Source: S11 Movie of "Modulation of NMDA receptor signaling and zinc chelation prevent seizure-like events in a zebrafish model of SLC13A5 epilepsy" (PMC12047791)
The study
SLC13A5 is a citrate transporter, and its loss in people causes an infantile epilepsy. The authors made zebrafish mutants in the two fish copies of the gene, slc13a5a and slc13a5b, and examine brain activity, metabolism and behaviour, including the possible roles of NMDA receptors and zinc.

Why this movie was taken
It is the zinc-treated condition of a calcium imaging experiment; a separate movie shows vehicle-treated mutants. It shows the midbrain of a live 3 dpf double mutant larva (slc13a5a−/−;slc13a5b−/−) kept in 25 µM ZnCl2 for 2 hours before imaging. Neurons carry elavl3:H2B-GCaMP6s (green, brighter when calcium rises). The larva was raised in PTU to prevent pigment, immobilised with α-bungarotoxin and tricaine, and embedded in agarose. Single panel, single confocal plane, 10X. Methods give 9.6 frames per second for about 5 min; the caption says 1,000 fps, so the real time per movie frame is unsure. No clock or scale bar.

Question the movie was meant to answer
What calcium activity do midbrain neurons of double mutant larvae show after zinc treatment, how often and how strongly?

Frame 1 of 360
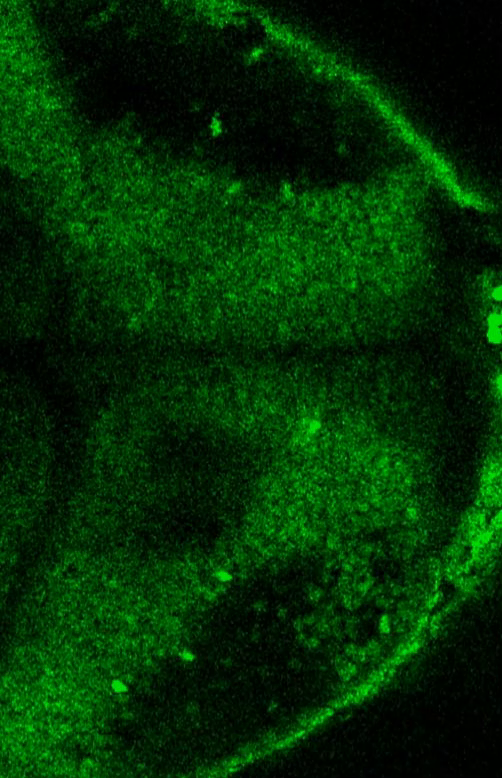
The midbrain of this 3 dpf double mutant seems to be at a low calcium baseline, with no broad region lit up as a synchronous discharge would be. Its two halves flank the dark midline. Densely packed neuronal nuclei, probably the periventricular cells of the optic tectum, give a dim, even signal. The darker lateral areas are probably neuropil, where axons and dendrites meet; they look empty because H2B confines GCaMP6s to nuclei. A few isolated nuclei along their borders are brighter, but one frame cannot separate firing from high resting calcium or strong expression. The bright outer rim is probably skin or autofluorescence, not neuronal activity.

When neurons fire, calcium enters through voltage-gated channels and NMDA receptors and reaches the nucleus, so the reporter follows bursts slowly rather than single spikes. SLC13A5 normally imports citrate with sodium. One hypothesis is that without it, citrate builds up outside cells and chelates zinc, a natural NMDA receptor inhibitor, leaving circuits overexcitable. Two hours in ZnCl2 tests whether added zinc restores that brake, though this movie alone cannot show rescue. α-Bungarotoxin blocks neuromuscular transmission, while tricaine, a sodium channel blocker, may itself dampen firing.

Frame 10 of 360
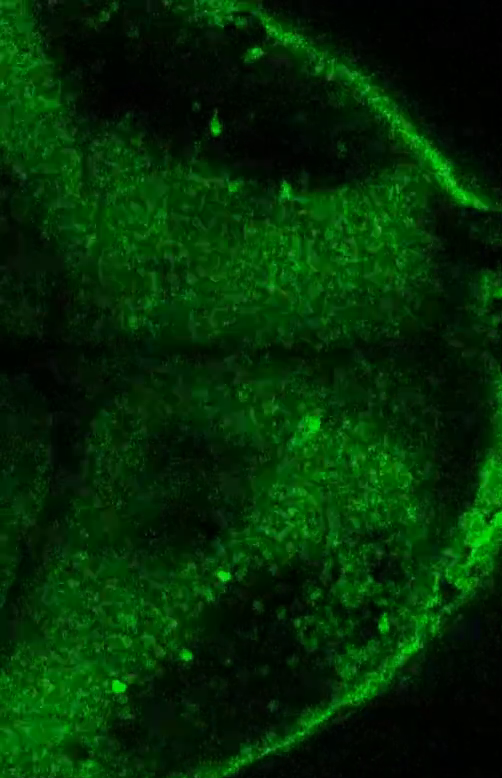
The tectal neurons remain near baseline, with neither a spreading wave nor a synchronous rise across the two halves. The densely packed nuclei change no more than frame-to-frame noise and compression. The isolated bright nuclei along the neuropil borders and near the midline also hold their signal, which makes strong expression or high resting calcium more likely than brief firing. Nuclear GCaMP6s decays over seconds, though, and the real duration of this interval is unsure, so sustained activity is not excluded.

One small cluster at the outer edge, near the midline, does change: it stays bright at first, then fades almost completely while neighbouring structures keep their positions. If these are neurons, their calcium may be falling after an earlier discharge. Their position in the rim leaves their identity uncertain, and non-neuronal cells slipping out of the plane could look the same. This quiet stretch fits restrained excitability, but is too short to credit to zinc.

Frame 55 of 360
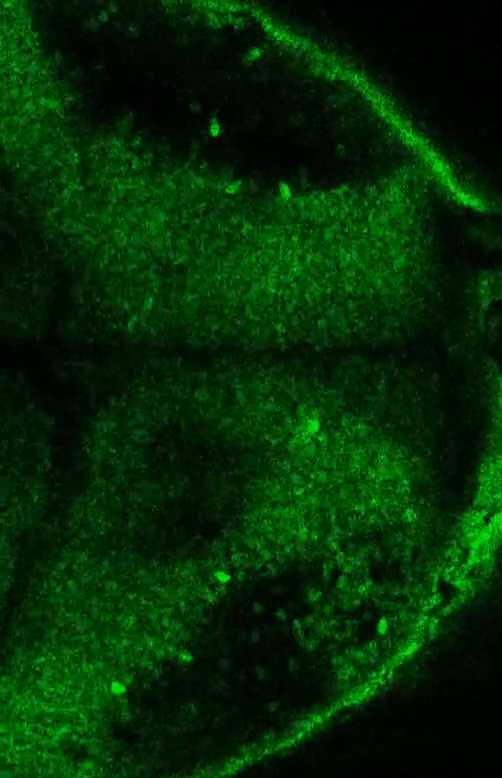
The midbrain stays quiet: the tectal neurons show no wave, no synchronous rise across the midline, and no nucleus that clearly brightens and decays as it would after a burst. The packed nuclei keep an even, low GCaMP6s signal, and their changing texture is video compression rather than calcium. Most of the isolated bright nuclei hold their signal, so strong expression or steadily high resting calcium now looks likelier than firing, though the uncertain frame timing still limits this.

One possible exception is a small nucleus on a neuropil border, which dims gradually while its bright neighbours hold. If it is a neuron, its calcium may be relaxing after earlier activity, but a slight shift out of the plane could do the same.

Circuits held below the threshold for recruiting one another would look like this. Zinc restraining NMDA receptors is one possible cause, tricaine another, and a lull between discharges a third.

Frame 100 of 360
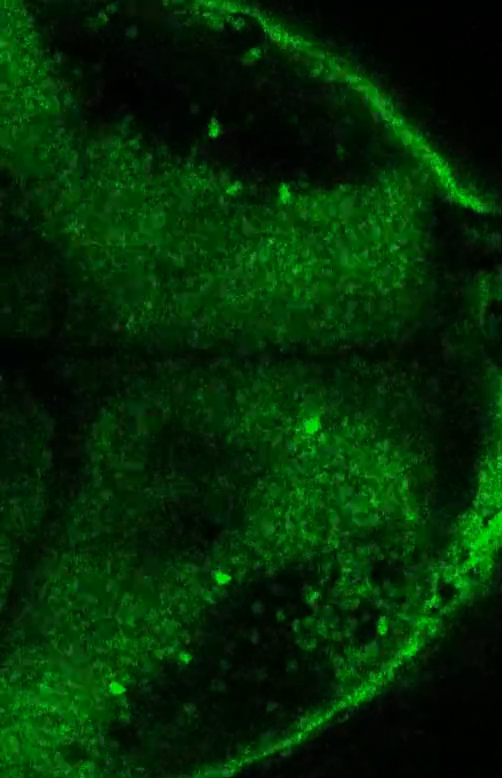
Most tectal neurons stay near their calcium baseline, with no wave and no rise shared across the midline, but one small spot does change. Where the packed layer meets the scattered cells beside the neuropil, it brightens by about three quarters, stays above half of that rise for roughly six frames (63 to 68), then returns to its former level while its surroundings hold. That quick rise and return is what a short burst in one neuron would give, since GCaMP6s brightens as calcium enters and dims as it is cleared. The spot is elongated and faint, so a cell passing through the plane remains possible.

The bright nuclei along the neuropil borders and near the midline persist at about the same level. None fades away as a neuron recovering from a burst should, which weakens the earlier suggestion that one of them was relaxing after activity.

The spot's neighbours do not follow it, so any firing here fails to recruit a local group. Zinc block of NMDA receptors remains one possible cause, and tricaine another.

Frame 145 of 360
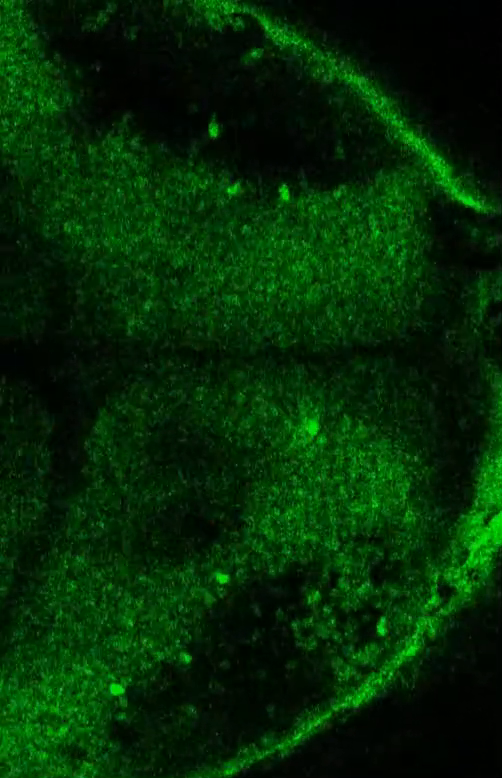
The tectal neurons remain mostly at their calcium baseline: neither half shows a wave or a shared rise. One small nucleus among the scattered cells between the neuropil and the outer rim is a possible exception. It brightens by about a third, peaks near frame 114 and is back within about ten frames, while a much brighter nucleus beside it stays steady. That could be a brief calcium rise in one neuron, but it is only modestly larger than the spot's usual flicker.

The packed nuclei change mainly in grain, which follows noise and compression. The bright nuclei along both neuropil borders keep their places and roughly their brightness, so they are more likely strongly expressing cells, or cells with steadily high calcium, than neurons caught mid-burst. The bright nucleus near the midline holds its level too, and gives no sign of driving a local group.

Activity here, if real, stays within single cells. Large, synchronous discharges are therefore not frequent in this larva. Zinc inhibiting NMDA receptors could keep the circuit below its recruitment threshold, but tricaine could too, and only the vehicle-treated mutants can help separate these.

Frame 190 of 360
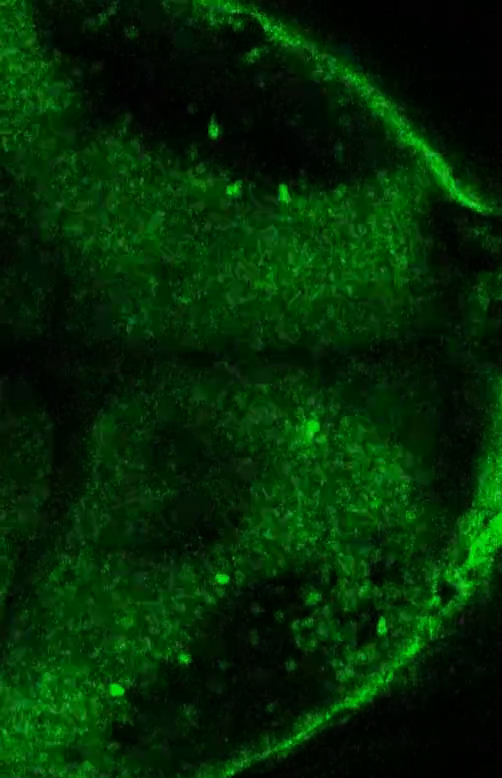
The tectal network stays at its calcium baseline on both sides of the midline, with no wave or shared rise. The packed nuclei look patchier at the end, but this follows compression, not a new pattern of activity.

Next to the bright nucleus near the midline, a small neighbour becomes about a fifth brighter from around frame 167, holds for some 15 frames, then gives back roughly half of the gain. The bright nucleus itself changes by only a few percent, so this may be a modest calcium rise in one neuron. It does not fall fully back to its old level, and tissue drifting slowly through the plane could bring such a cell into better focus, so I would not call it a clear transient or one cell recruiting another. In the last frame or two, a faint nucleus inside the neuropil begins to brighten, too late here to judge.

More than halfway through the movie, the midbrain has shown no large discharge. That fits circuits held below their recruitment threshold, possibly by zinc acting on NMDA receptors, but tricaine remains an alternative, and nuclear GCaMP6s would miss sparse single spikes.

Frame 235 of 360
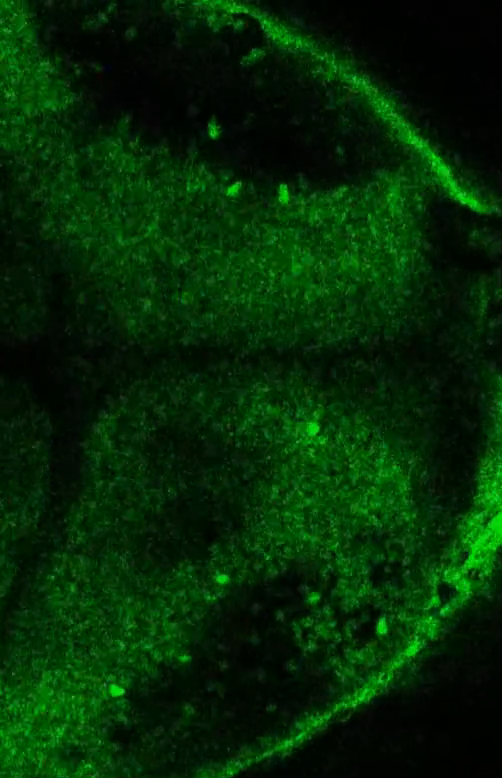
A single neuron inside the tectal neuropil now shows a clear calcium transient. Its small, round, previously faint nucleus climbs to about 2.4 times its baseline within some five frames, peaks near frame 194, stays above half of the rise until about frame 200 and is back near baseline by about frame 208. The fast rise and slower decay, in a nucleus that does not move while its neighbours hold steady, are what a burst of firing followed by calcium clearance should give, and focus drift would not produce them. The cell could be one of the superficial interneurons known to lie in this neuropil (PMC6418075), but its type is not marked.

The burst stays with this one cell. The packed tectal nuclei on both sides of the midline show no wave or shared rise, so the network is not silent but does not recruit its cells together.

The bright nuclei bordering the neuropil and near the midline persist, although one small border nucleus becomes fainter without a preceding rise. Falling calcium or a slow slide out of the plane could explain that.

Zinc-restrained NMDA receptors could contribute to keeping firing isolated. Tricaine could too, although 168 mg/L did not significantly reduce tectal activity in 4 dpf larvae in other work (PMC11458748).

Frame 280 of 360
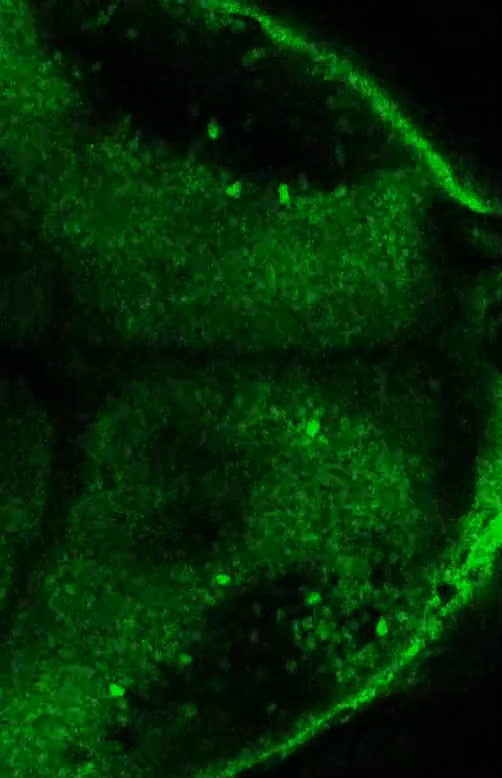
The tectal network stays at its calcium baseline on both sides of the midline: no wave or shared rise crosses the packed nuclei, and no single nucleus shows a clear flare and decay. Their smoother look at the end is compression. The neuropil neuron that fired earlier does not fire visibly again, so its burst was not part of a fast rhythm.

Two nuclei change slowly and in opposite directions. The small one on the neuropil border loses roughly another sixth of its signal, while one at the edge of the scattered cells in the same neuropil gains about as much. Neither has a sharp onset. Slow shifts in resting calcium are possible, but tissue moving gradually through the plane would also dim some cells and brighten others, and that is the simpler reading.

With over three quarters of the movie seen, no network discharge is evident, which suggests that firing is too sparse to recruit neighbours. Zinc holding NMDA receptors partly closed could produce this, but so could tricaine, and the movie cannot tell them apart.

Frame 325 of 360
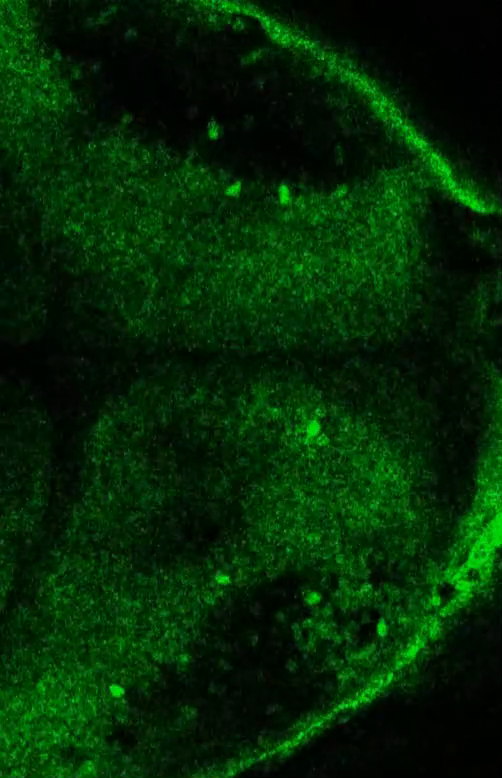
The midbrain neurons stay near their calcium baseline, and no wave, shared rise across the midline or clear flare in a single nucleus interrupts it. The packed tectal nuclei change only in grain, with compression. Most bright nuclei along the neuropil borders and near the midline hold their places, again favouring strong expression or steadily high calcium.

The small border nucleus keeps fading and is now at little more than half its level at the start, so this is a lasting decline rather than flicker. It has had no burst from which to recover, and the tissue is slowly shifting, so loss of focus probably accounts for much of it.

The packed layer does not brighten either; its signal has drifted down by nearly a fifth since the start. There is therefore no sign of the slow calcium loading that prolonged depolarization or failing calcium clearance would probably cause. The decline itself could be bleaching or focus, so it does not show that calcium fell. Zinc restraint of NMDA receptors and damping by tricaine both remain possible.

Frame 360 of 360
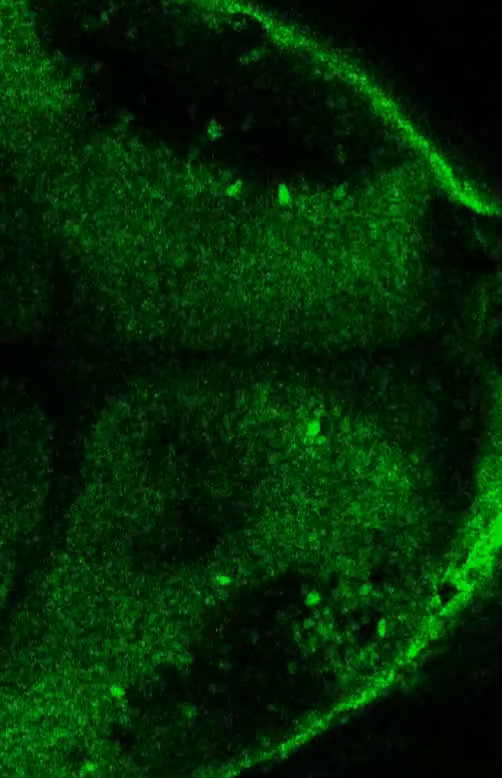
The tectal network ends the movie at its calcium baseline, with no wave, no rise shared across the midline and no nucleus that clearly flares and decays in these last frames. The packed nuclei briefly look smoother and then regain their grain, which is compression. Most bright nuclei near the midline and along the neuropil borders are still in place, but the small border nucleus that had been fading now barely stands out from the packed layer.

Across the whole movie I saw no network discharge. Activity appeared only as isolated single-cell events: one clear transient in a neuropil neuron near frame 194, and weaker candidates near frames 65 and 114 in small cells beside the neuropil. None recruited its neighbours. The early fading in the rim was of uncertain identity, and the slow fades and gains in other nuclei probably owe much to tissue drift.

Sparse, unsynchronized firing fits zinc restraining NMDA receptors in mutants whose extra citrate may chelate it, but tricaine or a lull could also explain it. Crediting zinc requires vehicle-treated mutants imaged identically, and more than one larva.

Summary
In these midbrain neurons, firing admits calcium through voltage-gated channels and NMDA receptors; bursts then raise nuclear GCaMP6s for seconds. The hypothesis tested is that losing SLC13A5 leaves citrate outside cells, where it chelates zinc and frees NMDA receptors from inhibition (proposed in PMC6155422). Added zinc should restore that brake.

From frames 1 to 360, the packed tectal nuclei showed no wave or shared rise on either side of the midline; apart from a slow decline of 10 to 20%, their average signal varied by little more than 1%. The network was not silent. One neuron inside the neuropil fired clearly, its nucleus reaching about 2.4 times baseline near frame 194 and recovering by about frame 208. Weaker candidates appeared near frames 65 and 114 in small cells beside the neuropil. A bright rim cluster faded by about frame 12, its identity uncertain. One neuropil-border nucleus faded steadily while another inside the same neuropil brightened steadily. The tissue shifts throughout, so focus could explain both.

The 360 frames would span about 38 s at 9.6 frames per second, or about 5 min if they cover the whole recording. The clear transient halves in about seven frames, 0.7 s or 6 s on these two scales. A nuclear GCaMP3 took about 2 s (PMC4244806), and GCaMP6s is a slow variant, so the longer span seems likelier.

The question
Partly answered. Activity was sparse and unsynchronized: one strong single-cell transient (frames 190 to 208), one weaker but fairly distinct (63 to 68), one doubtful (112 to 116), and no network discharge. Single-cell rises of about half or more in the packed layer should have been visible; rises of a fifth would be missed, as would single spikes.

Counted with one rule (a fast rise of at least half over baseline), this larva gave 2 candidate events, against 8 in the vehicle-treated mutant movie, 5 in the vehicle-treated/control-morpholino mutant, 21 in the untreated mutant and 6 in wild type. The direction fits a calming effect of zinc. Each is one larva in one plane, and the mutant controls themselves differ widely, so this does not show that zinc caused the quiet. Tricaine is a weaker alternative, since 168 mg/L did not significantly reduce tectal activity in 4 dpf larvae (PMC11458748), but sampling or a lull could still explain it. More larvae per group are needed.

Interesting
1. The one clear burst came from a nucleus inside the neuropil, not from the packed layer. It could be a superficial interneuron, a GABAergic type that lies there (PMC6418075), which would mean that some firing under zinc is inhibitory. The event is certain, the cell type is a guess. A GABAergic reporter combined with calcium imaging, with and without zinc, would test it.

2. A few scattered nuclei remain much brighter than the packed population. They could be strongly expressing neurons, a distinct cell type, or stressed cells with high calcium. Similar bright nuclei appear in wild-type and vehicle-treated larvae, so they are not special to zinc. A calcium-insensitive nuclear marker, cell-type labels and a death stain, imaged in volume, would separate these and show whether the slow fades and gains are calcium or focus.

3. The bright rim cluster in frame 1 dims smoothly to background by about frame 12. It may be a non-neuronal calcium event ending or cells leaving the plane. The loss is clear, its meaning is a guess. Imaging reporter-negative siblings and adding skin or blood cell markers in a z-stack would test this.

